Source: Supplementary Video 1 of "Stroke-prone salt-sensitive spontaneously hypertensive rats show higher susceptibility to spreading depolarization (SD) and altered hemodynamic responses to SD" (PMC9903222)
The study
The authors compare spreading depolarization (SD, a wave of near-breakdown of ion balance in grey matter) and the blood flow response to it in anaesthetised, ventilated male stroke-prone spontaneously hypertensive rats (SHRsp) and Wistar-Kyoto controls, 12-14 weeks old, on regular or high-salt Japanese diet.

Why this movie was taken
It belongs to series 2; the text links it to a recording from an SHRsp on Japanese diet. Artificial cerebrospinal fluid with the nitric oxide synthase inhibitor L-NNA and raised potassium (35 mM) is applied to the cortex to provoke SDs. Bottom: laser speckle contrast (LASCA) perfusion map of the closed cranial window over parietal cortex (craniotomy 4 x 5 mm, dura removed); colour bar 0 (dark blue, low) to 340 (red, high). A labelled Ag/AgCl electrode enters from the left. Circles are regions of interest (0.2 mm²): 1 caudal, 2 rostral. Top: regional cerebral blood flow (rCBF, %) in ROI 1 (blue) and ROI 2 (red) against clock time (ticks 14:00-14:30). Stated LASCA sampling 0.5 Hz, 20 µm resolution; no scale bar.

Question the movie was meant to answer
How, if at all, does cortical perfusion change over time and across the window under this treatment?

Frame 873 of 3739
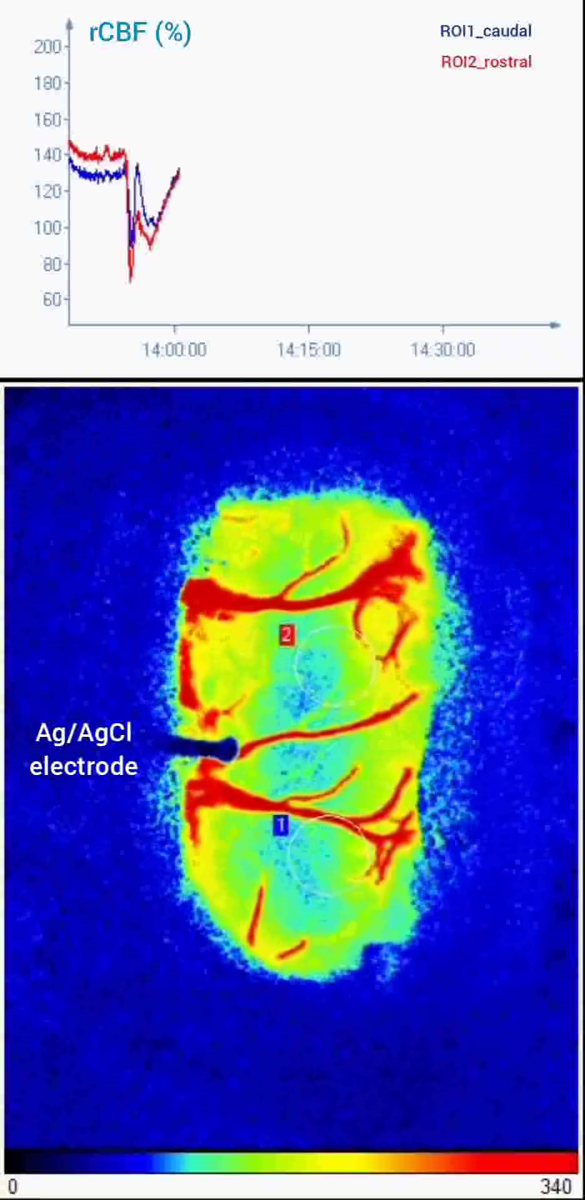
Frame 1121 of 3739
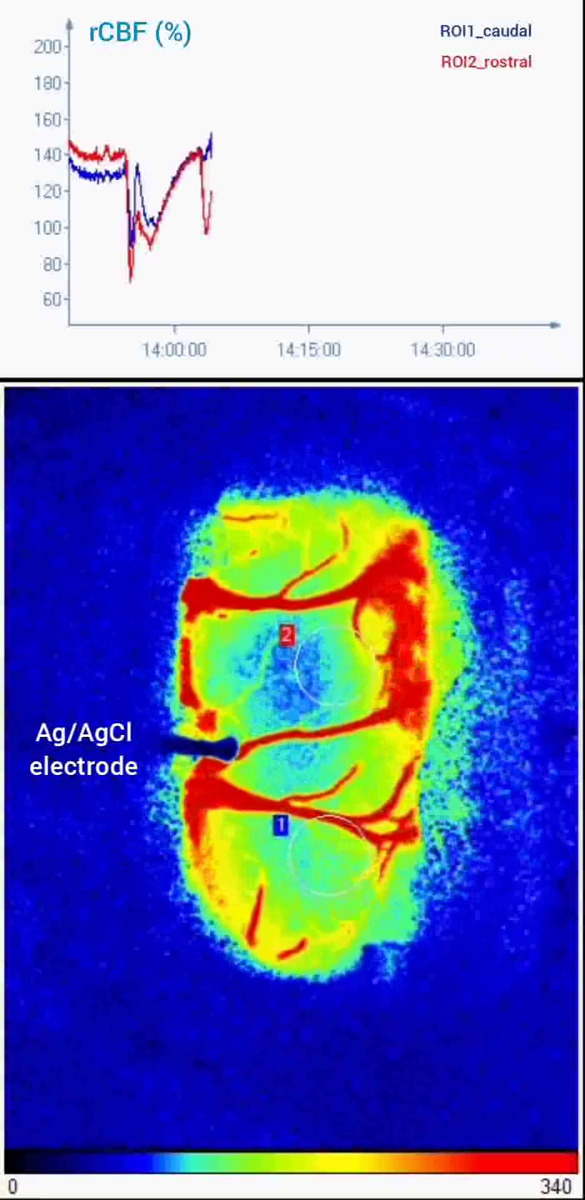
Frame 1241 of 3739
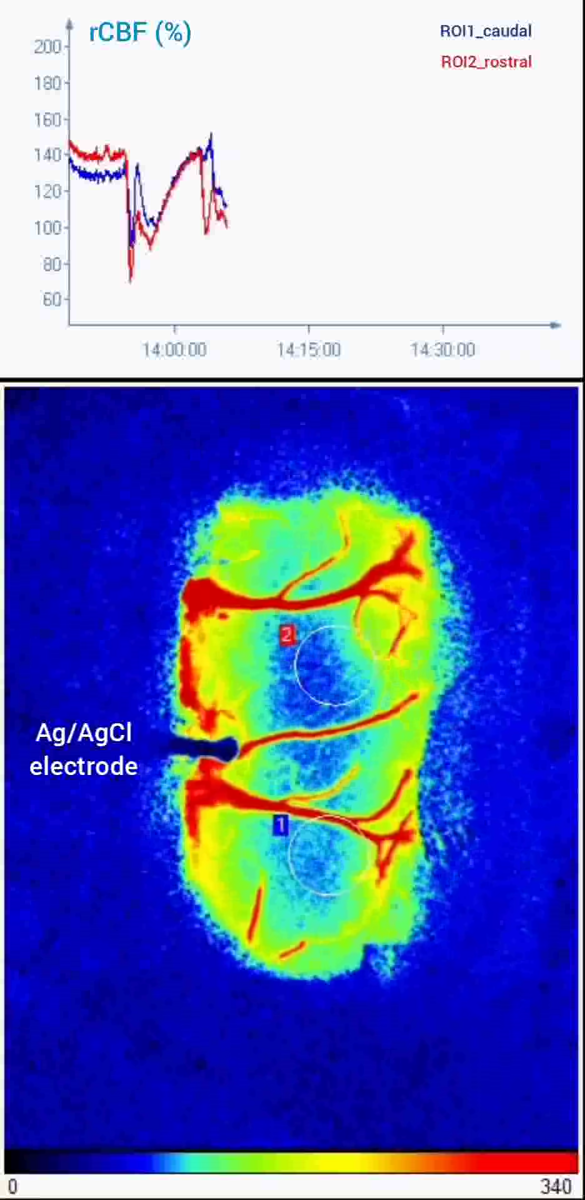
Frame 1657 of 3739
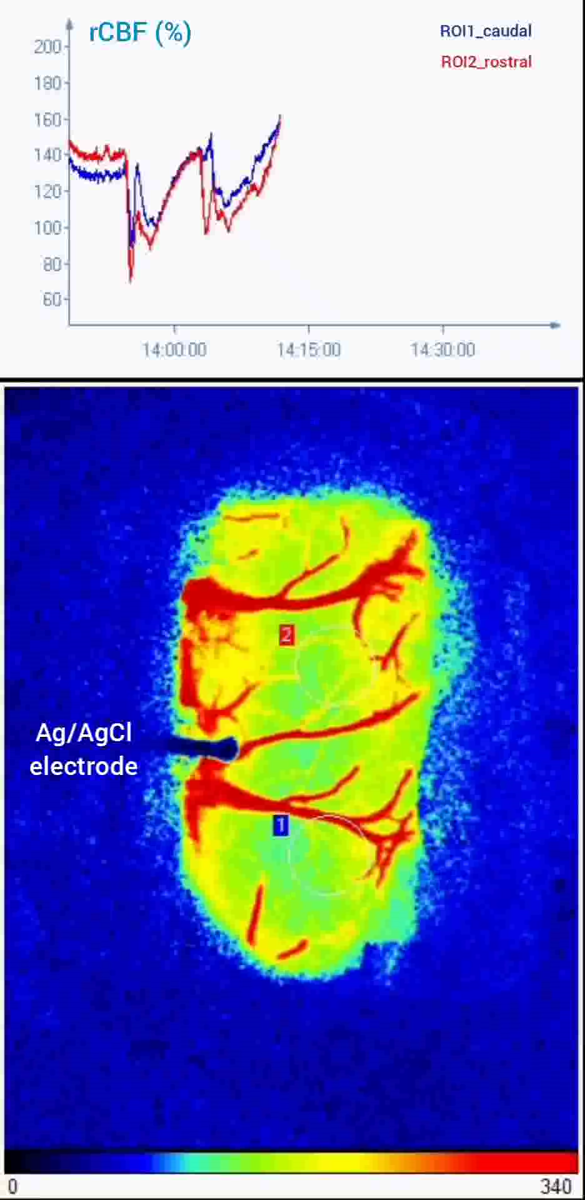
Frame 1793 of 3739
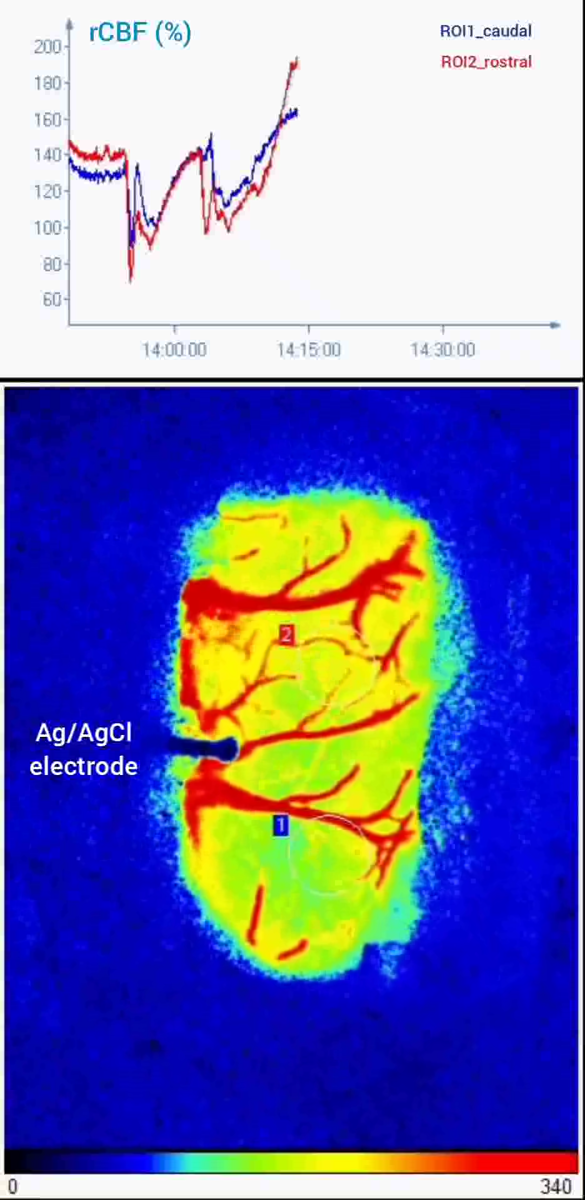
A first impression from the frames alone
The second and third events may be one wave circling the constricted core. The notes treat the 14:03 and 14:08 events as separate depolarizations. Put in order, the flow changes suggest a loop. Low flow in the rostral core and caudal electrode-side tissue (1068) is followed by intense hyperaemia on the rostral flank opposite the electrode (1121). Hyperaemia then strengthens on the caudal part of that flank (1175), and the caudal region constricts from its flank-facing edge (1175-1241). According to the notes, low flow next appears in caudal electrode-side tissue near 14:08 and runs rostrally along that margin. This is one rotational sense around a central band that may still be refractory. Re-entrant and spiral spreading depolarizations are known in other preparations; their presence here is inferred. The near-simultaneous start at two sites, the gap between about 14:06 and 14:08 and the absence of a DC trace are weak links.

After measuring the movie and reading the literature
Third flow dip: likely restart, loop not seen
In one rat treated to provoke waves of electrical failure in the brain, a third blood-flow dip began beside the electrode over three minutes after the second had swept the window, and no full-strength wave was seen linking them, so a fresh local start is more likely than one circling wave, although a weak or out-of-view return cannot be excluded.

What cannot be settled comes first. There is one rat and one third event, no second spreading-ischaemia movie, and flow is only a stand-in for the electrical wave. Weak waves could pass unseen.

Spreading depolarization is a slow wave of electrical failure in grey matter; here it narrows vessels before flow surges. Are the second (about 14:02) and third (about 14:07) flow events one wave circling a poorly perfused band?

The sequence described for the second event is largely right. Flow falls nearly together on the rostral flank with the core, and in caudal tissue beside the electrode. One constriction runs rostrally past the electrode and over the top; another runs caudally down the flank and across the caudal cortex. The longest paths turn clockwise, but the flank focus also spreads rostrally. So two sources, not one circling front, make the pattern.

The link to the third event is not seen. The second event's last crossing ends by 14:03.9; the third begins at 14:07.2. In the 75 seconds before it, 0 of 18 sites crossed my detection limit. Test dips of the second event's full size were found at 17 of these sites, one being blind; dips of one third size were found reliably at 11 of 18, and few of those lie in the core. Against my reading, a small patch of falling flow does move clockwise along the outer flank at 14:06.0-14:06.8, then fades. It follows a rebound peak; the matching fall after the first event did not travel.

The third event starts in two patches beside the electrode and spreads rostrally and caudally. A rotating front would arrive from one side. By first threshold it starts inside the window; by steepest fall, inside and edge cannot be told apart. Its start is near, but does not overlap, the second event's electrode-side focus. Its rostral run is 3.4 times slower and it covers a fifth of the window; refractory tissue would explain this, untested.

The paper's DC trace has large steps about 8.5 min apart and a small bump starting about 13.6 min, against 8.6 and 13.4 min for flow at the electrode (read by eye). The paper counts two depolarizations per event and mentions no third.

A local restart is most likely (55%), a return from outside or below next (25%), flow change alone 12%, a loop within view 6%. A mouse speckle study saw no re-entry under KCl and made the same out-of-window caveat. What remains new is modest: two near-simultaneous foci and an uncounted small third event, in one recording.

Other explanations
1) Wave leaving the window or running deep and re-entering near the electrode: about 25%. For: small window; the clockwise flank patch; no onset gradient from the edge inward. Against: threshold onset is 14-26 half-px inside the edge. Not excluded.

2) One wave circling inside the window: about 6%. For: dominant clockwise paths of event 2; the flank patch at 6.0-6.75. Against: 0 of 18 sites crossed the criterion; the patch fades near y=142, and core patches show no fall; event 3 spreads both ways. A wave under one third of event 2's size is not excluded in the core or caudal core.

3) Flow change without depolarization: about 12%. For: the movie shows only flow; a flank undershoot and rebound follow both events 1 and 2. Against: travelling constriction then hyperaemia, with a time-matched small DC bump.

4) Display, compression or motion artefact: about 2%. Against: 9-17 SD in four sectors over many frames, stationary vessels.

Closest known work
Nearest opened: PMC7393358 (passages), laser speckle of KCl-evoked depolarizations in mice. Same: uneven paths, changes of direction in the window. Differs: it saw NO re-entering or spiral waves and could not exclude re-entry outside the window. It cites Santos 2014 (spiral waves, gyrencephalic brain) and Kumagai (waves circling an ischaemic core in rodents); neither was opened.
PMC3882242 (passages): model where slow recovery causes bypass, slowing, or free ends that circle. No flow.
PMC12491806 (passages): L-NAME plus 35 mM potassium in rat, one central flow ROI.
PMC11816831: swine; cites Santos only.
PMC9903222 is the source.
Left as new: one recording with two near-simultaneous foci passing a hypoperfused band on opposite sides, and a small third event that the source does not count.

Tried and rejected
An earlier draft said no front exists in the gap and that a front one sixth of event 2's size would stand out; the added tests contradict both, and both are withdrawn. First-threshold isochrones for event 2 were rejected because the whole window dips slightly at once. The flank dip at 5.0-5.3 as a missing link was rejected because event 1 has a similar one. The medial onset-map correlation between events 2 and 3 (rho 0.41) is weak and not used. A check failed on a format error and was rerun. In Video 2 the stimulation artefact fills 1500-1640, so only later intervals count.

